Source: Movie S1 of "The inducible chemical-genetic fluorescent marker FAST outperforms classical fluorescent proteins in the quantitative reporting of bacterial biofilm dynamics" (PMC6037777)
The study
The authors grow Escherichia coli biofilms in millifluidic PDMS channels (1 mm wide and high) under continuous medium flow (1 ml/h, 37 °C) and compare genetically encoded fluorescent reporters over time.

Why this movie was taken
It compares two reporters carried by the same protein. The strain, MG1655-F-FAST-mCherry, carries an F pilus plasmid that promotes biofilm formation and constitutively expresses a FAST-mCherry fusion. Red is mCherry, a fluorescent protein. Green is FAST, a small tag that fluoresces when it binds a dye, HBR-2,5-DM, supplied at 2 µM in the medium. The channels are overlaid in one panel, so red plus green appears yellow. Exposures were 400 ms (red) and 100 ms (green), so the two brightnesses are not directly comparable. Widefield, 20× objective; field about 430 × 330 µm, no scale bar or printed clock. Stated as the first 12 h of growth, one frame every 4 min; 153 frames at that interval would span only about 10 h, so exact timing is unsure.

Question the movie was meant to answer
How do the red and green signals change over time and across the field as the biofilm grows?

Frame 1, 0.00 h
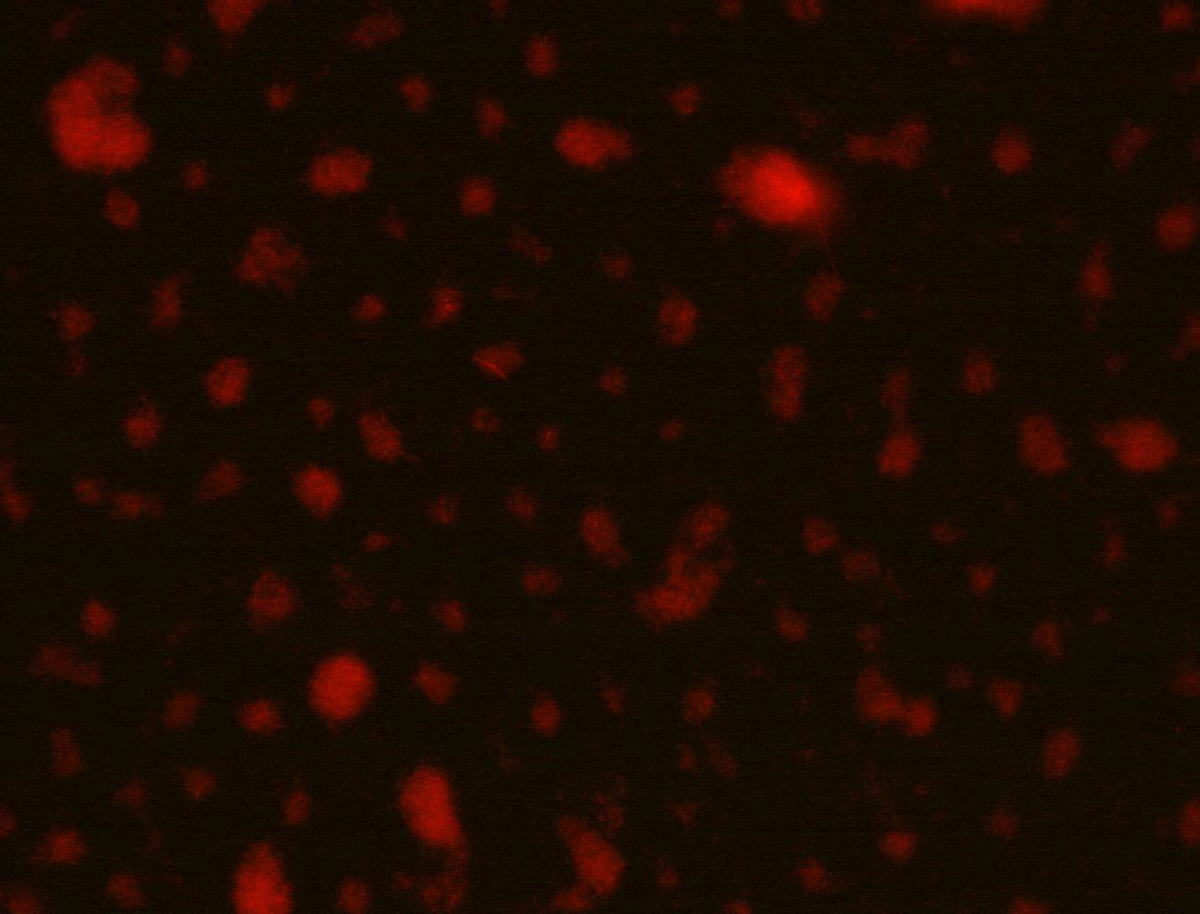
The E. coli cells have already colonised the channel wall as scattered microcolonies, most about 10-20 µm across and the largest about 40 µm, so each holds many cells and the biofilm is past first attachment. F pili are known to tie cells to one another and to surfaces, while flowing medium brings nutrients and oxygen and carries off loose cells. Bare surface still separates the clusters, and some elongated or paired clusters probably reflect neighbours merging or several founders.

Every cell makes FAST and mCherry as one fusion, so both signals start from the same protein supply but need different things to light up. mCherry's chromophore matures slowly and requires molecular oxygen; FAST needs no such maturation and fluoresces on reversibly binding dye, which must reach the cells. As respiring cells accumulate and consume oxygen, the pair can show whether a change reflects protein amount or conditions for fluorescence.

At this moment the clusters show mCherry, so the fusion is expressed and enough oxygen was available earlier to mature it. The largest clusters are brightest, probably because widefield sums more cell layers. FAST is not detectable above background: the dye may not have arrived or equilibrated, or the shorter exposure may miss a weak signal.

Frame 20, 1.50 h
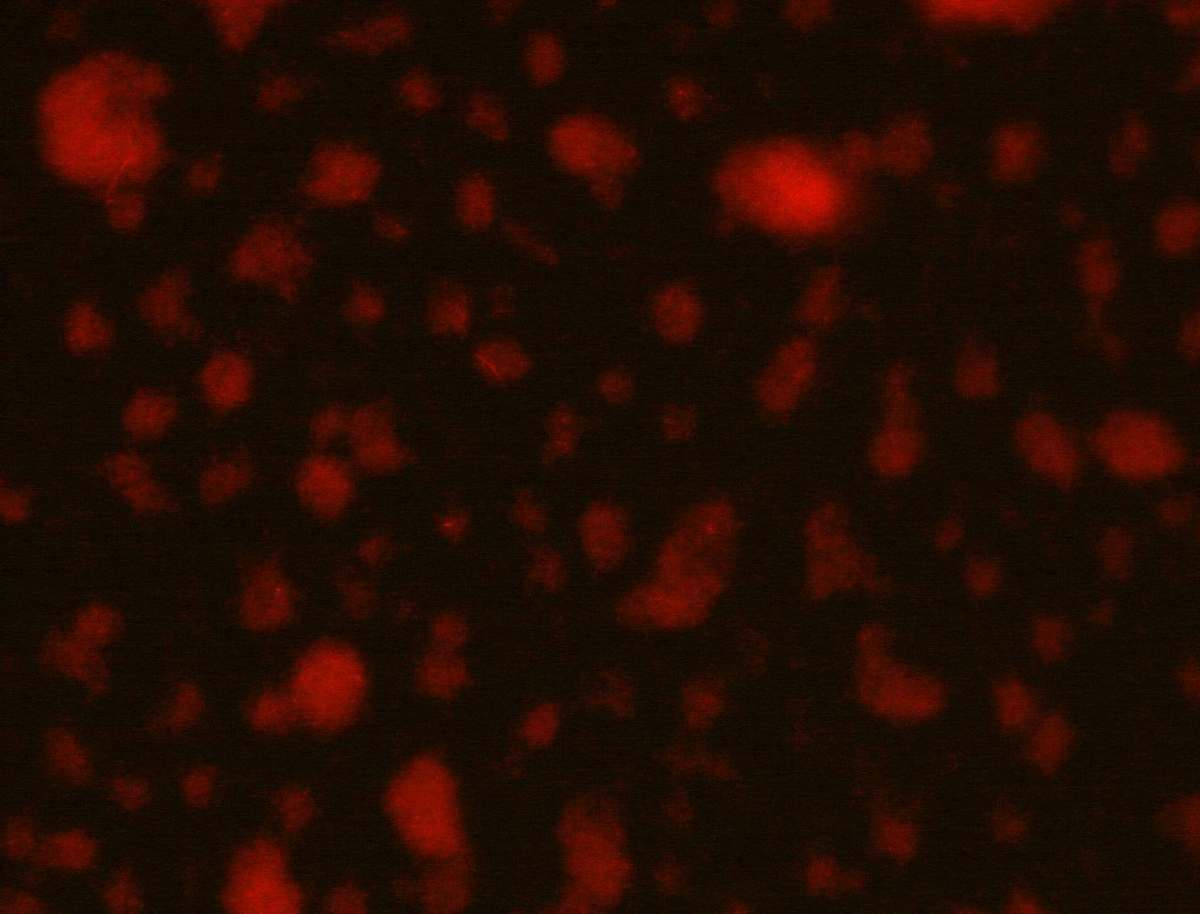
The microcolonies are growing and coalescing into fewer, larger clusters. Several of the biggest have gained roughly three quarters in area, the notched one has filled most of its gap, and several neighbouring pairs have fused into single bent or elongated masses. Division is the likely source of the growth, although area misses cells added upward and cells lost to flow.

Growth alone cannot explain every merger. One small cluster joined a neighbour about 20 µm away within the first quarter hour, so it was probably loosely attached and slid or rolled. Flow could have pushed it. F pili, which are known to extend and retract (PMC10076315), could also have pulled it, but pili are not visible here.

The cells keep making and maturing mCherry fast enough to offset dilution: its sum over the field rises about 1.8-fold, slightly more than the covered area. Most clusters brighten modestly, by roughly 10-35%, probably because they gain cell layers, but the brightest one is already dimming slightly by 1.5 h. FAST is still undetectable in cells that clearly contain the fusion, so missing protein is an unlikely cause; insufficient dye or detection sensitivity remains more plausible.

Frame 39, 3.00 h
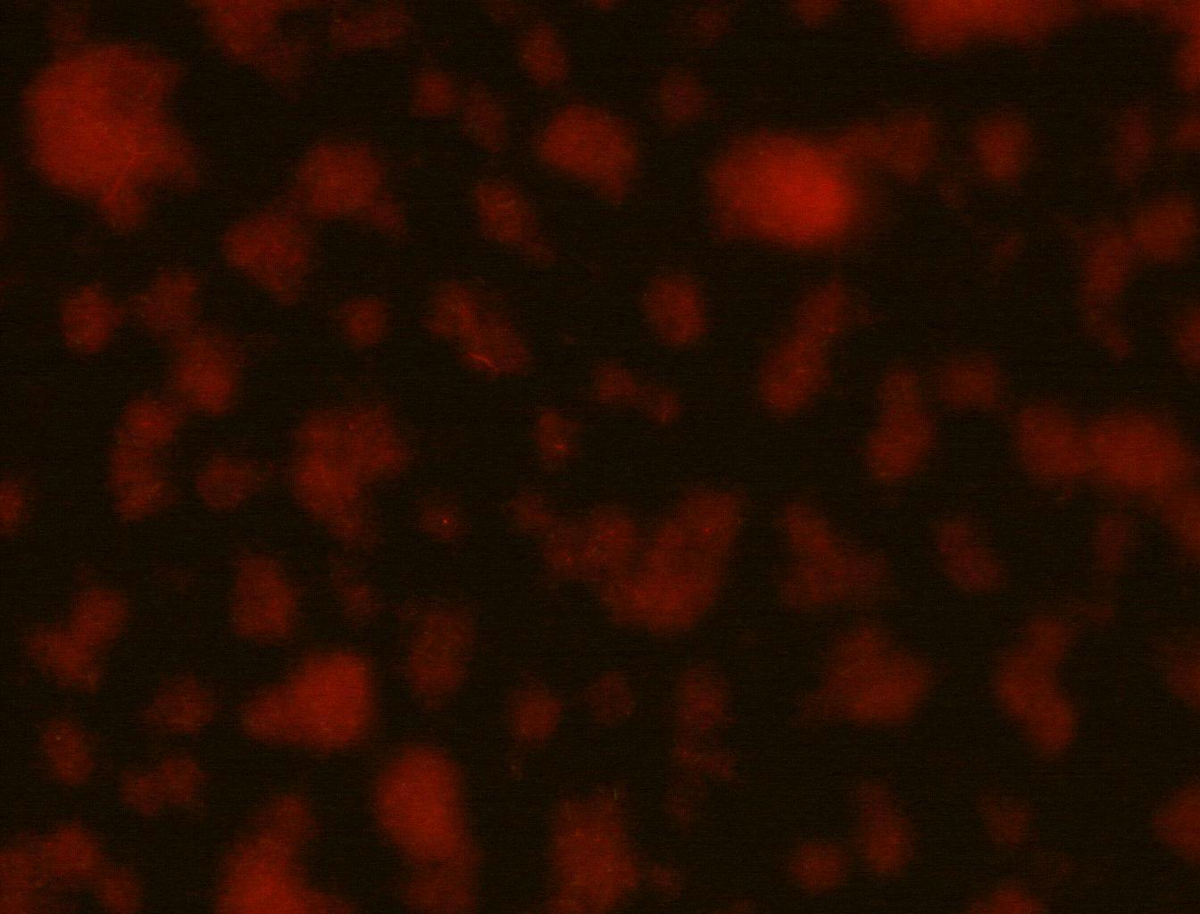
The microcolonies keep growing and coalescing, now mostly in place. The left-centre trio closes its internal gap by about 2.2 h, the large central mass meets its smaller neighbour by about 2.5 h, and the pair near the right edge joins at about the same time. These gradual contacts fit cell division pushing edges together, probably with F pili helping to hold the new junctions.

mCherry is now dimming within clusters, and its sum over the field stops rising at about 2.4 h while covered area keeps growing. Existing mature mCherry is therefore being spread over more cells with little net replacement. In other *E. coli* strains mCherry needs about 60-80 min to mature, in steps that consume oxygen (PMC3796512), so fast division or falling oxygen could each leave newly made fusion dark. The thick, brightest cluster starts first, but small, isolated clusters also lose about a third of their peak, so oxygen loss confined to thick interiors is not enough. Photobleaching or slight defocus could contribute.

A curved, roughly 10 µm bright strand stays in one cluster, perhaps a filamentous cell that dilutes its mCherry less. FAST is only just reaching the detection limit, with a few very faint points by 3 h, so its dye supply or detection still appears limiting.

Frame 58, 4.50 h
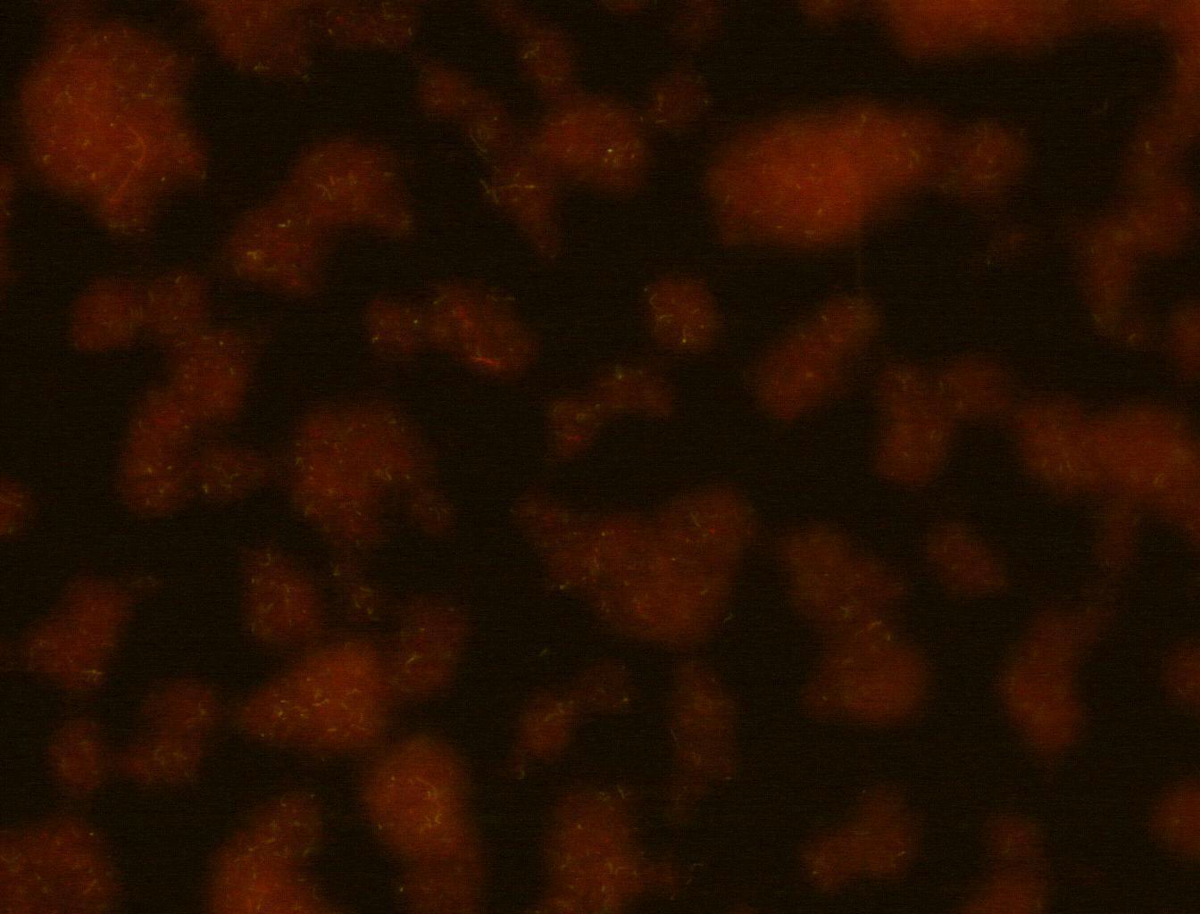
The cells are beginning to show FAST as mCherry keeps fading within clusters, so one fusion protein is now giving opposite signals. Very faint points and strands are present from about 3.1 h and become plain around 3.5-3.8 h, followed by a weak diffuse signal in large and small clusters alike. This near-simultaneous onset supports dye delivery or gradual uptake as the earlier limit, while the dark gaps show that the signal is associated with biomass.

FAST is uneven: strands of roughly 5-10 µm, perhaps elongated cells or short chains, stand out from their neighbours. They may hold more fusion or admit or retain more dye; nonspecific dye binding cannot be excluded.

mCherry falls by about a third in the once-bright core of the large upper-right cluster, and also in small clusters. Its sum over the field nevertheless stays almost constant as the biomass spreads, which points to dilution with little newly matured protein. Channel-wide oxygen depletion could hold maturation back in this way; bleaching could contribute only if some new mature protein replaced it. FAST's appearance makes wholesale loss of fusion less likely. Clusters continue to merge, including two neighbours right of centre by about 4 h.

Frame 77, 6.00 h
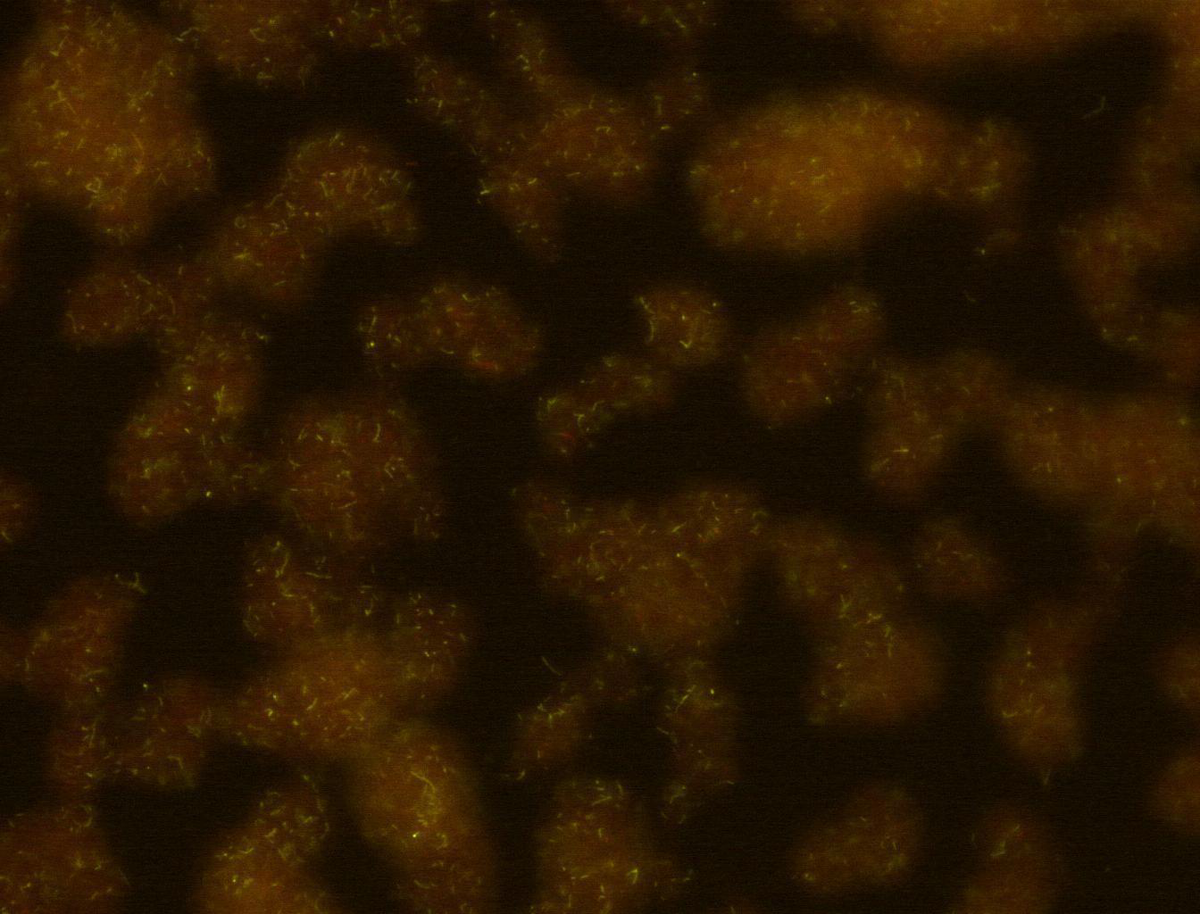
The cells now fluoresce through FAST in every microcolony, while mCherry's fade comes to an end. In fixed clusters mCherry bottoms out at about 4.6-5 h in small ones and about 5.5 h in the largest, and by 6 h small clusters are already slightly brighter. Dilution has therefore stopped outrunning supply, perhaps because cells grow more slowly or add layers, or because maturation continues at a low rate. Some FAST spillover into the mCherry channel could also offset a continuing loss.

FAST climbs smoothly, roughly doubling every 50 min and far faster than covered area. It becomes diffuse even in the large upper-right cluster, which suggests dye reaches much of its thickness and argues against fusion loss as the cause of mCherry's earlier decline. Flow at this rate should replace the channel's medium within minutes. The dye binds FAST at about 8 nM, and FAST dye exchange takes seconds in mammalian cells (PMC5618792), so a rise lasting hours needs another delay, perhaps dye absorption by PDMS, slow entry into these bacteria or accumulating fusion.

FAST-bright strands multiply, notably along one edge of the small round central cluster, while a few mCherry-bright cells show little FAST. Cells therefore differ in dye access, protein age or maturation, not just protein amount. The clusters expand modestly, and several lower-left neighbours fuse into a continuous mass.

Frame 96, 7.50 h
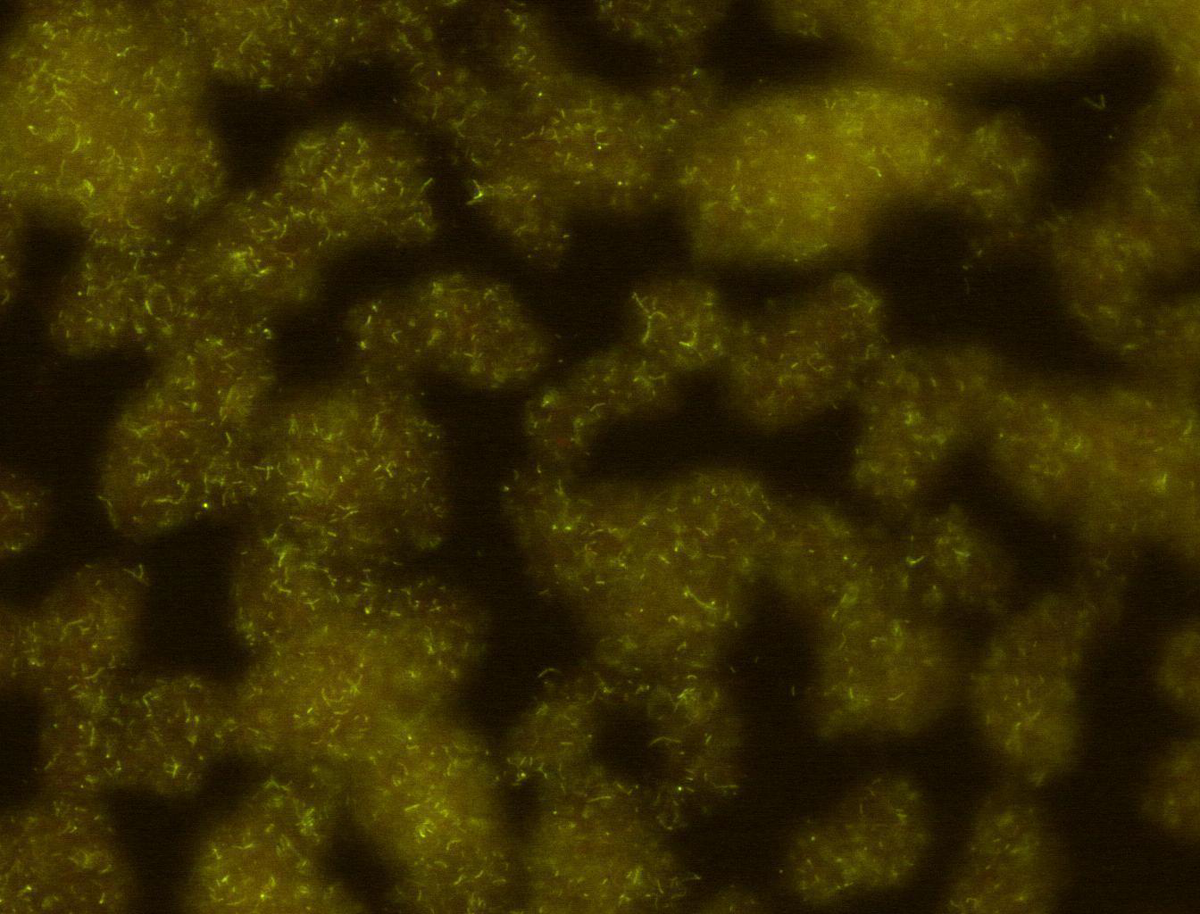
The cells of every microcolony brighten in both reporters, FAST much faster than mCherry. FAST roughly doubles or more in fixed clusters, while the mCherry channel rises by about a quarter in thick clusters and nearly half in small ones. The two displayed signals are nearly level by 7.5 h, but unequal exposures make that meeting arbitrary.

FAST gains far more than the clusters' modest expansion, so the cells are probably still loading dye, accumulating fusion or stacking in more layers. The thick upper-right and upper-left clusters become brightest in diffuse FAST, strengthening the case that their fusion persists and dye reaches much of their depth. The mCherry channel's rise shows that its earlier fall was not a lasting shutdown of that signal. More cell layers, newly matured mCherry and FAST spillover could each supply it, and oxygen is not measured.

A branched group of FAST-bright strands on the small central cluster brightens but largely keeps its layout, suggesting cells that are held in place and divide little during this interval. That cluster joins its right-hand neighbour by about 7.5 h, while clusters below close around an open gap. Growth is linking the microcolonies into a network with channels between them.

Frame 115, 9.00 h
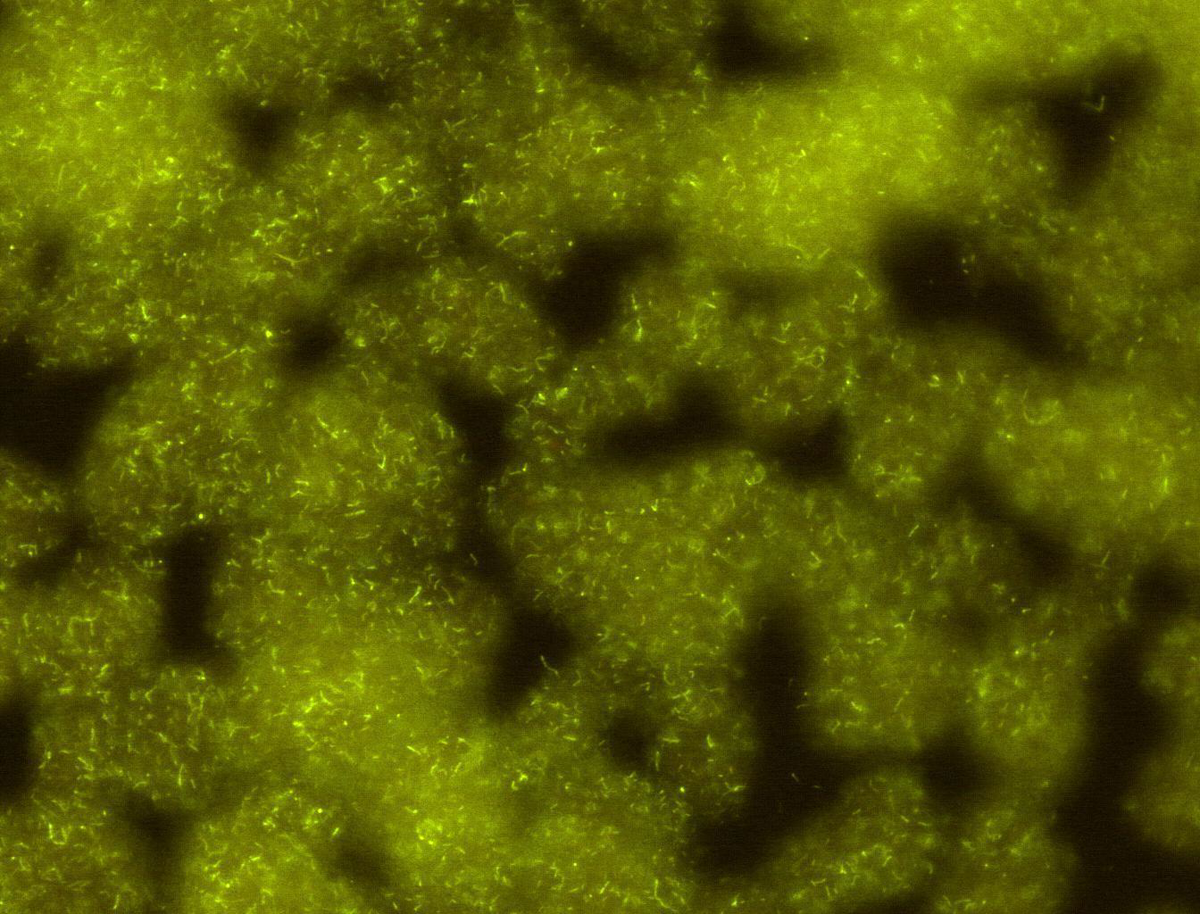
The microcolonies are fusing into a nearly continuous biofilm as their cells divide and pile up. The gap between the upper-right cluster and the small central cluster nearly closes by 9 h, the elongated space below that cluster splits in two, and the isolated lower-right cluster joins its neighbour to the right, though a thin gap remains above it. Open space shrinks to narrow pockets, which probably still carry some medium, though blurred light from cells above the wall could make contact look more complete than it is.

FAST rises smoothly throughout, doubling about every 70 min, and overtakes the displayed mCherry signal at around 8 h in small and large clusters alike. The absolute gain is largest in thick clusters. More cell layers probably contribute, along with dye loading and fusion accumulation.

The mCherry channel keeps rising too, with almost the same spatial pattern as FAST. Added mCherry-containing biomass or FAST spillover would both give this match. FAST still gains more.

The branched strands on the small central cluster rearrange and lose their shape by about 8.5 h, so those cells were held only for a time, or were displaced as neighbours grew.

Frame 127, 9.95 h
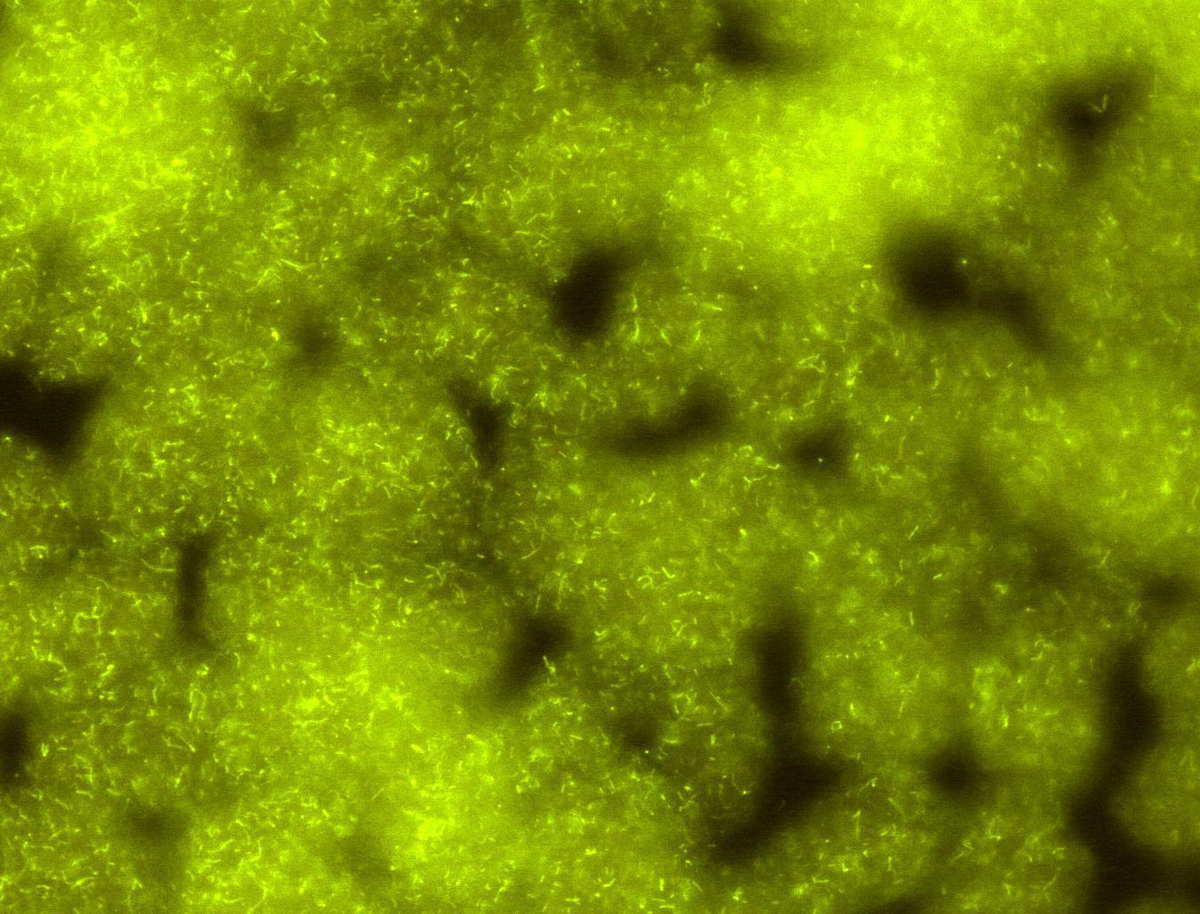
The biofilm is closing its remaining gaps as its cells divide and pile up. The thin gap above the small lower-right cluster fills by about 9.5-9.6 h, and the diagonal gap beside the thick right-hand cluster largely fills by the end. Dark pockets remain, though the dyed medium should reach them, as expected if the dye lights up only when bound to FAST. In the upper-right pocket a bent FAST-bright strand stays put, so it is probably anchored to the wall.

FAST climbs steadily everywhere, including areas already covered, so spreading alone cannot explain it. Thicker layers probably contribute, with more fusion or bound dye per cell. Diffuse light from deeper cells increasingly masks individual strands, and the thickest clusters are near display saturation.

The mCherry channel continues to rise, with much the same pattern as FAST. That fits added biomass with some mature mCherry, FAST spillover, or both. mCherry's earlier fall against rising FAST remains the clearest sign that the fused reporters depend on different conditions; oxygen limitation is plausible but unproven here.

